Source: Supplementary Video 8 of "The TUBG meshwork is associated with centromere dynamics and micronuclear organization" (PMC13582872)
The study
The authors use live imaging, immunofluorescence and ChIP-seq to ask how γ-tubulin (TUBG) and the centrosome relate to centromeres, the nucleus and micronuclei in interphase human cells.

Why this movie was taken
It belongs to the part on micronuclei, small DNA-containing bodies separate from the main nucleus (related to Fig. 9b). Live human U2OS osteosarcoma cells stably express an shRNA that lowers endogenous TUBG1, an shRNA-resistant TUBG-GFP, and PCNA-Chromobody-RFP, a marker for DNA replication. DNA is stained with Hoechst. In the frames, green should be TUBG-GFP, magenta PCNA-Chromobody and blue Hoechst; this colour key is inferred, not printed. No drug treatment is stated for this movie. It is a single merged panel of 24 frames. Z-stacks (1 µm between planes) were taken every 5 min and shown as maximum intensity projections. No clock, labels or scale bar are visible in the frames checked, and it is unsure whether each frame is one time point.

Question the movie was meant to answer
How do the TUBG, PCNA-Chromobody and DNA signals in a micronucleus behave over time, and are they related to one another?

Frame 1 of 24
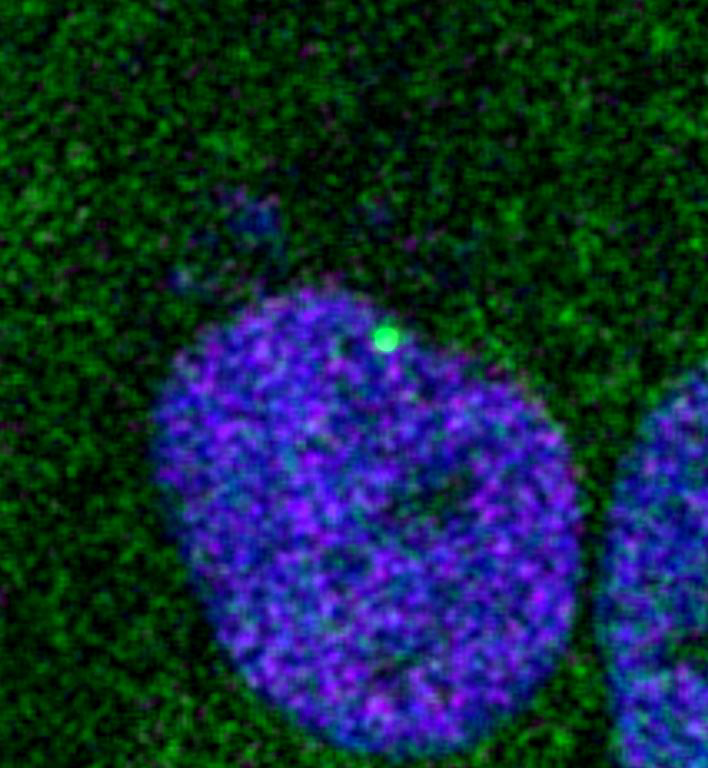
This U2OS cell is in interphase, with one intact main nucleus and a single centrosome docked at its edge. TUBG nucleates microtubules at the centrosome, and the rest is spread through the cytosol and, at lower levels, the nucleus. Here TUBG-GFP forms one compact focus at a shallow dip in the nuclear outline, over a diffuse, grainy cytoplasmic pool. One focus means the centrioles are still close together, though in a maximum projection it could lie above or below the nucleus rather than beside it.

PCNA is the sliding clamp that holds polymerases on DNA, and its chromobody gathers into foci where replication is active. In this nucleus it is finely mottled along with Hoechst and is weak in darker areas that are probably nucleoli. I see no clear replication foci, but noise could hide small early-S ones, so the cell-cycle stage stays open.

Micronuclei usually arise when a lagging chromosome or fragment gets its own envelope, often one poor in import and replication factors. Just outside the nucleus, on the centrosome's side, a faint Hoechst patch with traces of PCNA at its rim is the likely micronucleus. It has no distinct TUBG focus yet. The movie asks whether TUBG and PCNA come and go there along with the DNA.

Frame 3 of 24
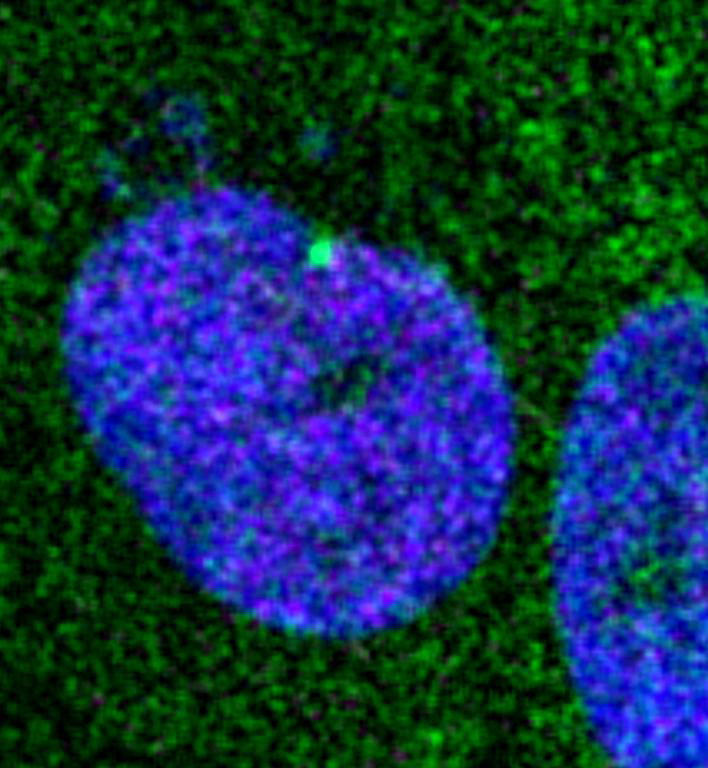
The centrosome stays tethered to this nucleus: its TUBG focus remains single and keeps its place in the nuclear dip as the nucleus shifts. The neighbouring nucleus moves much the same way, so most of this travel is stage drift or shared movement rather than migration. The dip itself becomes a sharper cleft. Elsewhere, centrosomal microtubules and dynein can indent the envelope, and that may apply here, though a slight nuclear rotation could also reveal it.

The extranuclear Hoechst signal keeps pace with the nucleus. I would refine my first note: it is a broken arc of patches, plus a separate small spot out from the centrosome that is now clearer. That spot is a second micronucleus candidate, and its signal probably includes some TUBG, although no focus stands out from the cytoplasmic grain. PCNA there is negligible. PCNA also looks weaker against Hoechst in the main nucleus, but bleaching or continuing dye uptake could explain that, and no replication foci appear.

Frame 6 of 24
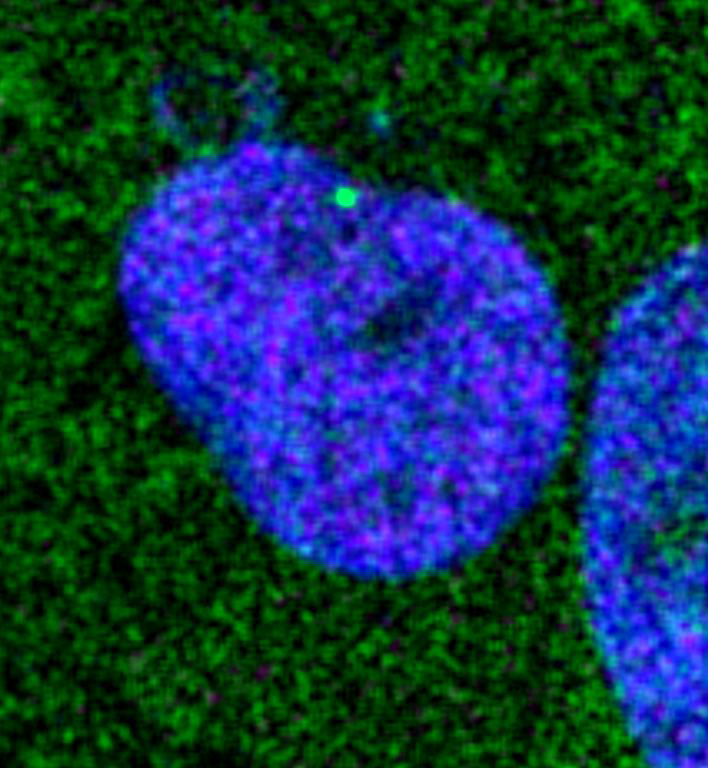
The main nucleus carries the larger extranuclear body along with it, which suggests a physical attachment. I'd correct my "broken arc of patches": Hoechst now outlines an almost closed ring that touches the nuclear pole, with a nearly empty interior. That fits a micronucleus or nuclear bleb whose sparse chromatin lies against its envelope, although without an envelope marker a dye-binding vesicle is possible. PCNA appears only as scattered flecks on the rim, too unsteady to call replication, and TUBG inside does not rise above the cytoplasmic grain.

The small body behaves differently: it lags the nucleus and ends up closer to its edge and to the centrosome, so it is probably not anchored like the ring. It stays compact, with mixed Hoechst and TUBG signal. The centrosome also slips slightly along the nuclear surface as the cleft broadens to a shallow dip, so its tether is probably flexible. Its single TUBG focus shows no centrosome separation, and nuclear PCNA still forms no clear replication foci.

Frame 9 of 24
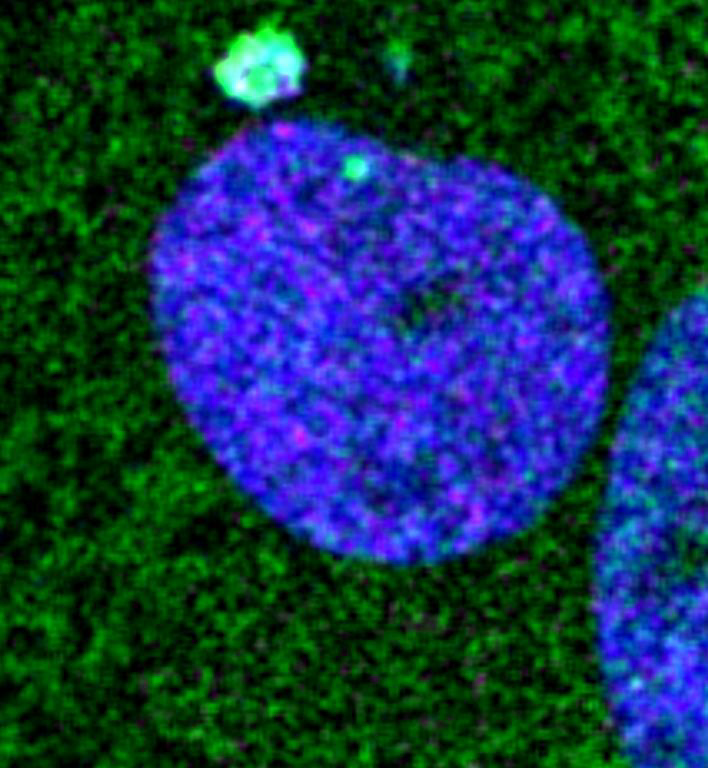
The micronucleus collapses and loads TUBG, DNA signal and PCNA together. Its Hoechst ring narrows to about three-quarters of its former width, nearly all in the first step. TUBG-GFP rises first on the side touching the nucleus, then in patches around the rim, and finally through most of the body. PCNA on the rim about doubles in that first step, then climbs until the whole body is about 1.5 times as bright as the main nucleus. Packing the same material tighter is unlikely to explain this, since PCNA gains proportionally more than Hoechst. Recruitment or trapping of both proteins is probable. PCNA fills the body without separate foci, so repair or simple accumulation fits as well as replication.

Rupture of the micronuclear envelope, which is common elsewhere and lets cytosolic components in (PMC6910827), could start this. Mixing with the cytosol alone would not do it, because both proteins end up far brighter than the cytosol around them. Without an envelope marker, a degradative vesicle or broad autofluorescence can't be excluded, as all three signals rise at once.

A narrow gap opens between body and nucleus only at the end, so the attachment I inferred may be loosening. The nucleus rounds up and its outline grows by roughly a tenth. The centrosome, still one TUBG focus, now overlaps that outline, so there is no sign that it moved to the micronucleus.

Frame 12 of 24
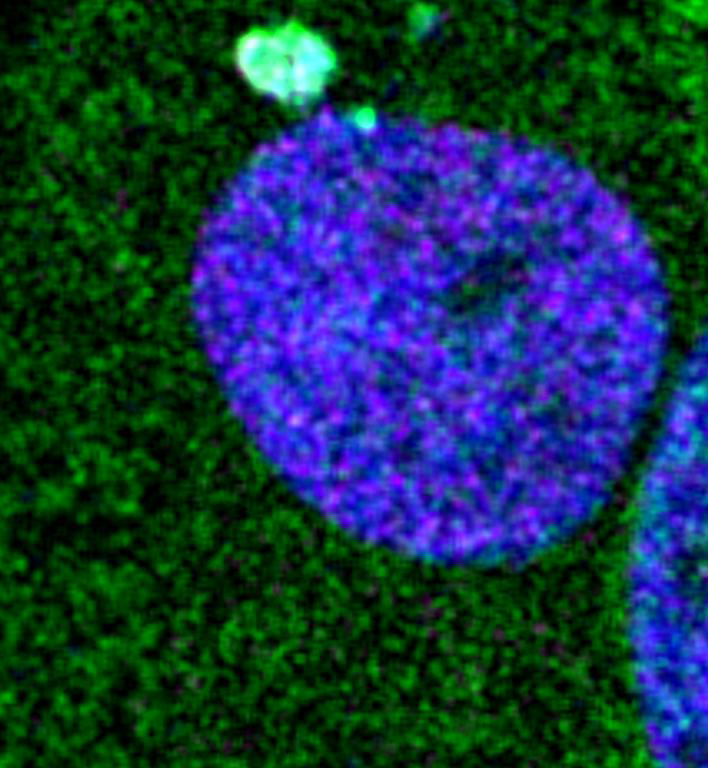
The micronucleus keeps its TUBG and PCNA but stops shrinking, so the earlier collapse has levelled off into a compact body. The open centre narrows to a slit, then largely fills, leaving two lobes rich in TUBG, Hoechst and PCNA. Condensing chromatin or recruited protein could fill it, though a turning body in a maximum projection could look the same. PCNA rises to nearly twice the main nucleus's brightness, then eases to about 1.6 times, spread over the body wherever Hoechst is bright. Both proteins are therefore held there together, which fits co-retention on the DNA. PCNA accumulation alone does not prove replication, and no discrete foci separate replication from repair or trapped protein.

The centrosome, still one TUBG focus, slides out from over the nucleus to its rim, closing roughly a third of its distance to the micronucleus as it slows. The probable nucleolus keeps its place within the nucleus meanwhile, so the centrosome is moving over the nuclear surface rather than being carried by a rolling nucleus. The small body holds nearly constant distance from the centrosome, so shared microtubules may link them, or both may simply drift together.

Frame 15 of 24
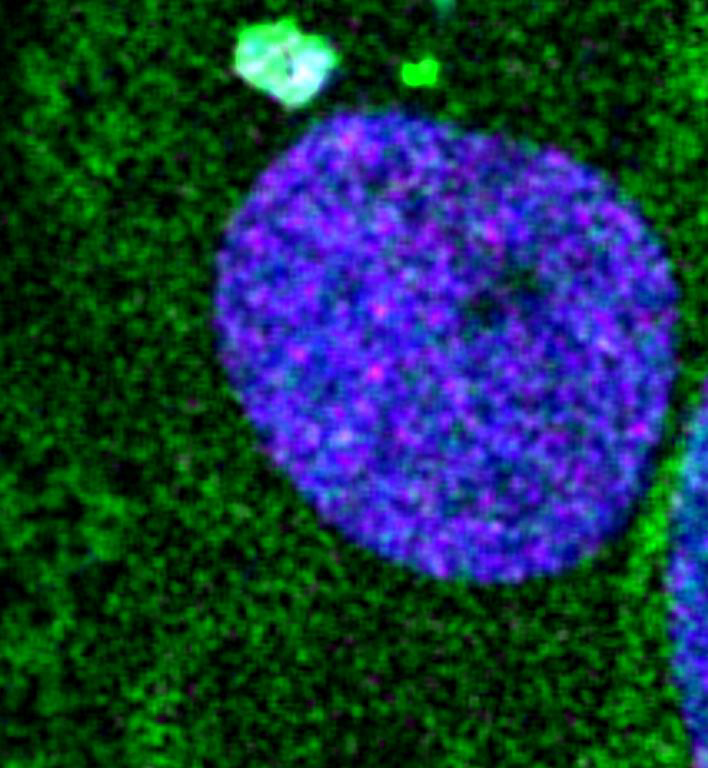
The centrosome is letting go of the nucleus. It first sits at the rim, then lies clear of it in the cytoplasm, and its single TUBG focus abruptly becomes two touching foci with about twice the former area. These are probably the two parental centrioles with their pericentriolar material, stacked in depth before and now turned to show both; they remain far too close to be mitotic poles. A loosened nuclear tether, or microtubule pulling, could explain the shift.

This movement takes the centrosome farther from the micronucleus, so the TUBG there is not maintained by centrosome contact. The micronucleus stays compact and rich in TUBG, Hoechst and PCNA, with PCNA steady at about 1.5 times the main nucleus's brightness; only the small flecks at its edge come and go. The detached centrosome shows TUBG almost alone, so GFP bleed-through is unlikely to explain the micronuclear Hoechst or PCNA signal. The steady PCNA would fit ongoing replication, repair or trapped protein, and no separate foci distinguish them. The small body is now closer to the centrosome, weakening my shared-microtubule link. Brighter nuclear PCNA spots are too few and changeable to call S phase.

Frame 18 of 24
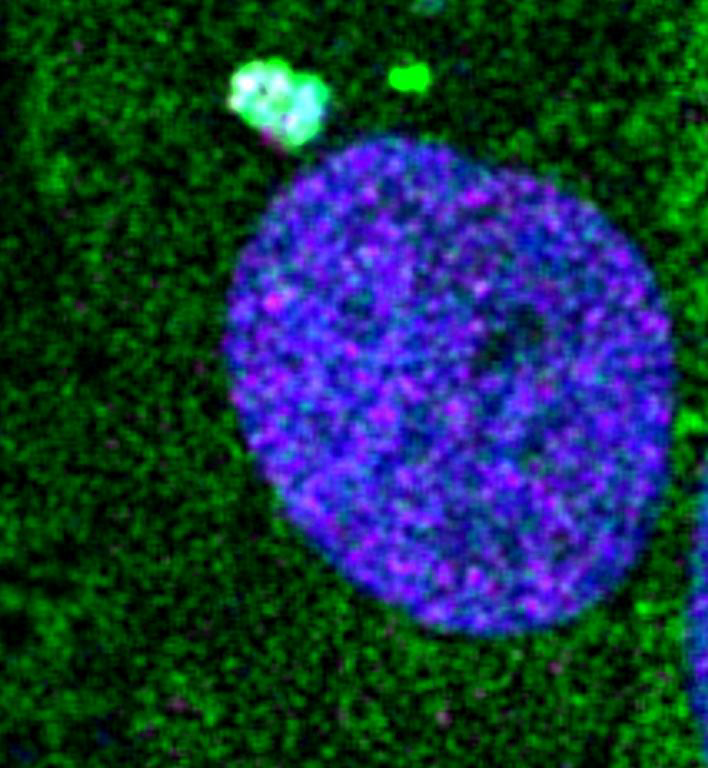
The micronucleus now stays with the nucleus while the centrosome keeps drifting outward. The gap between the TUBG focus and the nuclear rim widens gradually, and the micronucleus holds its place close to the rim. Its distance from the centrosome is almost unchanged, so the two pivot around each other rather than converge. A loosened centrosome tether with a micronucleus confined near the envelope would explain this, though depth is lost in projection.

The micronucleus keeps its TUBG, Hoechst and PCNA at a similar size, but a deeper notch separates its two lobes. That could be uneven chromatin compaction, early fragmentation or just turning. PCNA fills both lobes at about 1.6 to 1.7 times the main nucleus's brightness, so it is held there as durably as TUBG. The extra PCNA patch on the nucleus-facing edge at the end is a brief variation on that lasting signal. The nuclear PCNA fringe seen just before also vanishes, and probably reflects motion between channels.

The centrosome's two foci blend into one short bar, so the centrioles are not progressively separating. Nuclear PCNA still shows no stable replication foci.

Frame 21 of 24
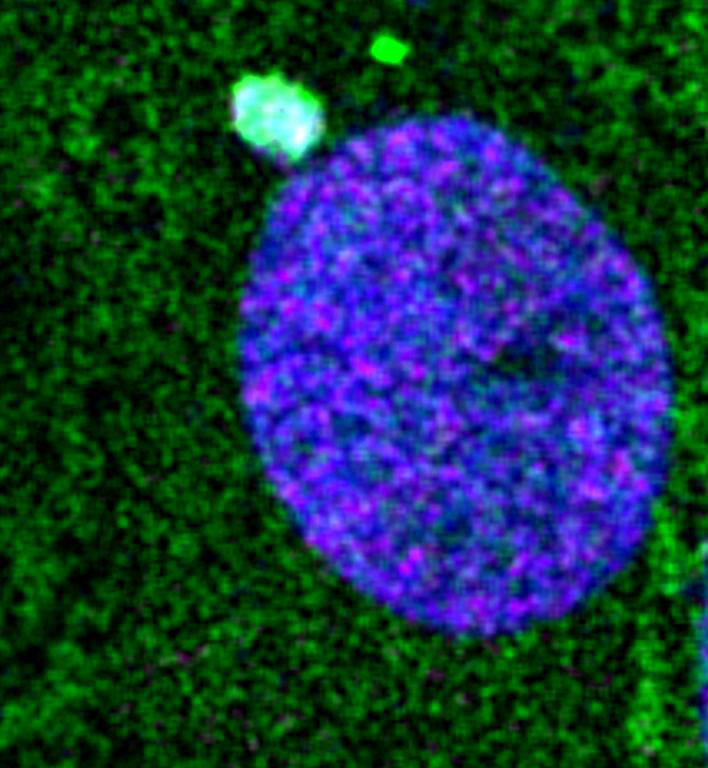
The micronucleus is settling into one compact body rather than breaking up. Its two lobes merge as the notch between them fills, which argues against the fragmentation I raised earlier; further chromatin packing or simple turning would both explain it. TUBG, Hoechst and PCNA all remain strong at similar size. The PCNA patch facing the nucleus disappears straight away, but PCNA in the body stays at about 1.7 times the main nucleus's brightness, with a short peak near twofold in the middle of this stretch. The shifting near-white areas are places where all three signals coincide, so PCNA is stably retained alongside TUBG. Whether it is copying or repairing DNA there remains open.

The micronucleus moves back against the nuclear rim while the centrosome moves slightly farther out, its short TUBG bar tightening into one focus. The centrioles have therefore not separated, though the bar may just have turned. Where the centrosome once sat, the nuclear dip smooths out and the nucleus becomes more oval. The probable nucleolus swings around the nuclear centre by roughly 20 to 30 degrees, so the nucleus is probably rotating beneath the centrosome. Rotation could account for the changed outline, though release from centrosome-linked forces could add to it. The small body slips to the edge of view, so I can no longer test its link to the centrosome.

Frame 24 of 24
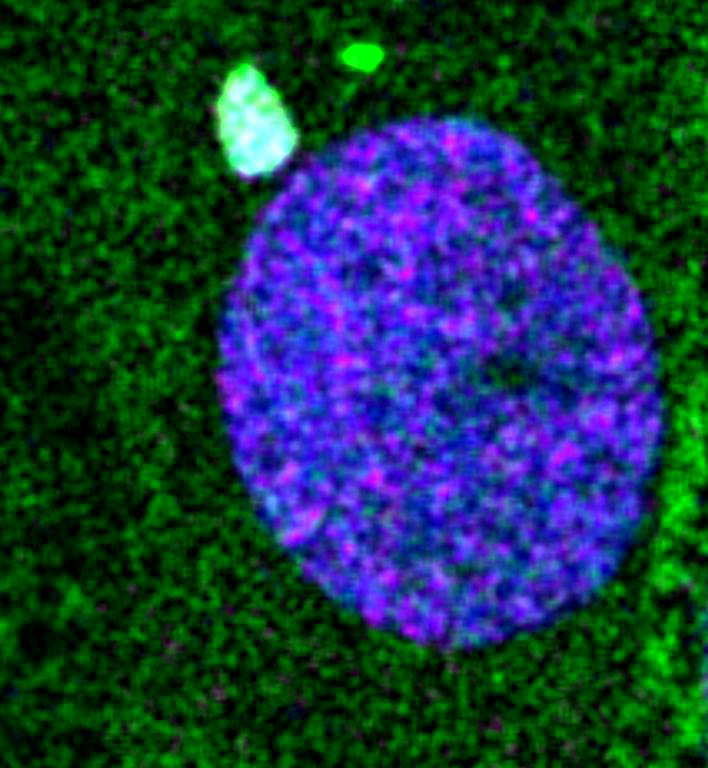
The micronucleus ends the movie as a compact body that still holds TUBG, PCNA and DNA together beside the nuclear rim. It stays blocky until the last frame, then becomes a teardrop with its narrow end away from the nucleus. With no loss of signal, turning or soft deformation is likelier than breakup. The more extensive near-white overlap reflects a real PCNA gain: PCNA in the body is now about twice as bright as in the main nucleus, its highest sustained level. It is spread through the DNA without a discrete focus, so replication, repair and trapped protein remain possible.

The centrosome's outward drift stalls, with its gap from the nucleus and distance from the micronucleus changing no more than frame-to-frame flicker. Its TUBG focus stretches back into a short bar, so the tightening I described was probably turning. Nuclear PCNA remains mottled without stable foci.

Overall, micronuclear TUBG and PCNA rose together as the DNA signal compacted, and both then stayed. That fits joint retention on condensed chromatin, perhaps after rupture. Elsewhere TUBG carries a PCNA-binding motif and the two form a complex in a cell-free system (PMC8219688), but this movie does not show binding or cause.

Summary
This interphase U2OS cell has a main nucleus, a centrosome and a probable micronucleus whose DNA and protein content changes sharply. If each frame is one 5-min time point, the micronucleus spends the first 25 min (frames 1-6) as a faint, nearly hollow Hoechst ring at the nuclear pole, with TUBG no higher than in the cytosol and only weak PCNA. It collapses between frames 6 and 7, and by about 40 min (frame 9) it has strong TUBG, Hoechst and PCNA signals. By 55 min (frame 12) it is a compact, two-lobed body. It keeps all three signals beside the nucleus until 115 min (frame 24), when it looks like a teardrop. Envelope rupture followed by protein accumulation on the exposed chromatin could explain this, but no envelope marker tests it. The centrosome starts in a dip of the nuclear outline, reaches the rim by 55 min and lies free in the cytoplasm from about 65 min, with its centrioles still close together. The nucleus rounds up, and its outline grows by about a quarter from frame 6 to the end, by real growth or flattening. Nuclear PCNA shows no stable replication foci.

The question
The movie answers this largely for timing and place. TUBG, PCNA and DNA signals in the micronucleus rise together as the ring collapses (frames 7-9) and stay high and overlapping to the end. PCNA goes from weak rim signal to about 1.5 times the main nucleus's brightness at frame 9, stays at 1.5 to 2 times through frames 10-21, and is about twofold at frames 22-24. The ratio of PCNA to Hoechst is also about twice that of the nucleus, so Hoechst bleed-through cannot explain it. The detached centrosome is bright for TUBG but almost blank for PCNA, so GFP bleed-through cannot either. TUBG is partly saturated, so its steadiness is less certain than PCNA's. PCNA does not form discrete foci, so active replication is possible but not shown. One micronucleus cannot show whether TUBG recruits PCNA, binds the DNA or drives its compaction.

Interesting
First, the collapse is abrupt, and PCNA accumulates with TUBG without reversing. PCNA-chromobody signal in the cytosol is very low, so mere entry of cytosol would not make the body brighter than the nucleus. Binding or trapping is probable, and TUBG is known to carry a PCNA-binding motif (PMC8219688). A degradative vesicle taking up dye and protein, or autofluorescent in every channel, remains possible. I am confident of the change and unsure of its cause. An NLS reporter with cGAS, lamin B1, LysoTracker and an EdU pulse would separate rupture, degradation and replication.

Second, the centrosome leaves the nucleus after the micronucleus compacts. Its TUBG focus doubles in area in a single step at frame 14, just as two touching foci appear, and hardly changes afterwards. Two centrioles turning side by side explains this better than gradual TUBG recruitment before mitosis. The detachment is clear; the reading of the foci is likely. Three-dimensional stacks with a centriole marker would test it.

Third, a small body with mixed TUBG and Hoechst signal moves independently of the ring before reaching the edge of view. It could be a second micronucleus or a vesicle; my confidence is low. Centromere or histone labelling, lamin staining and a wider field would identify it.

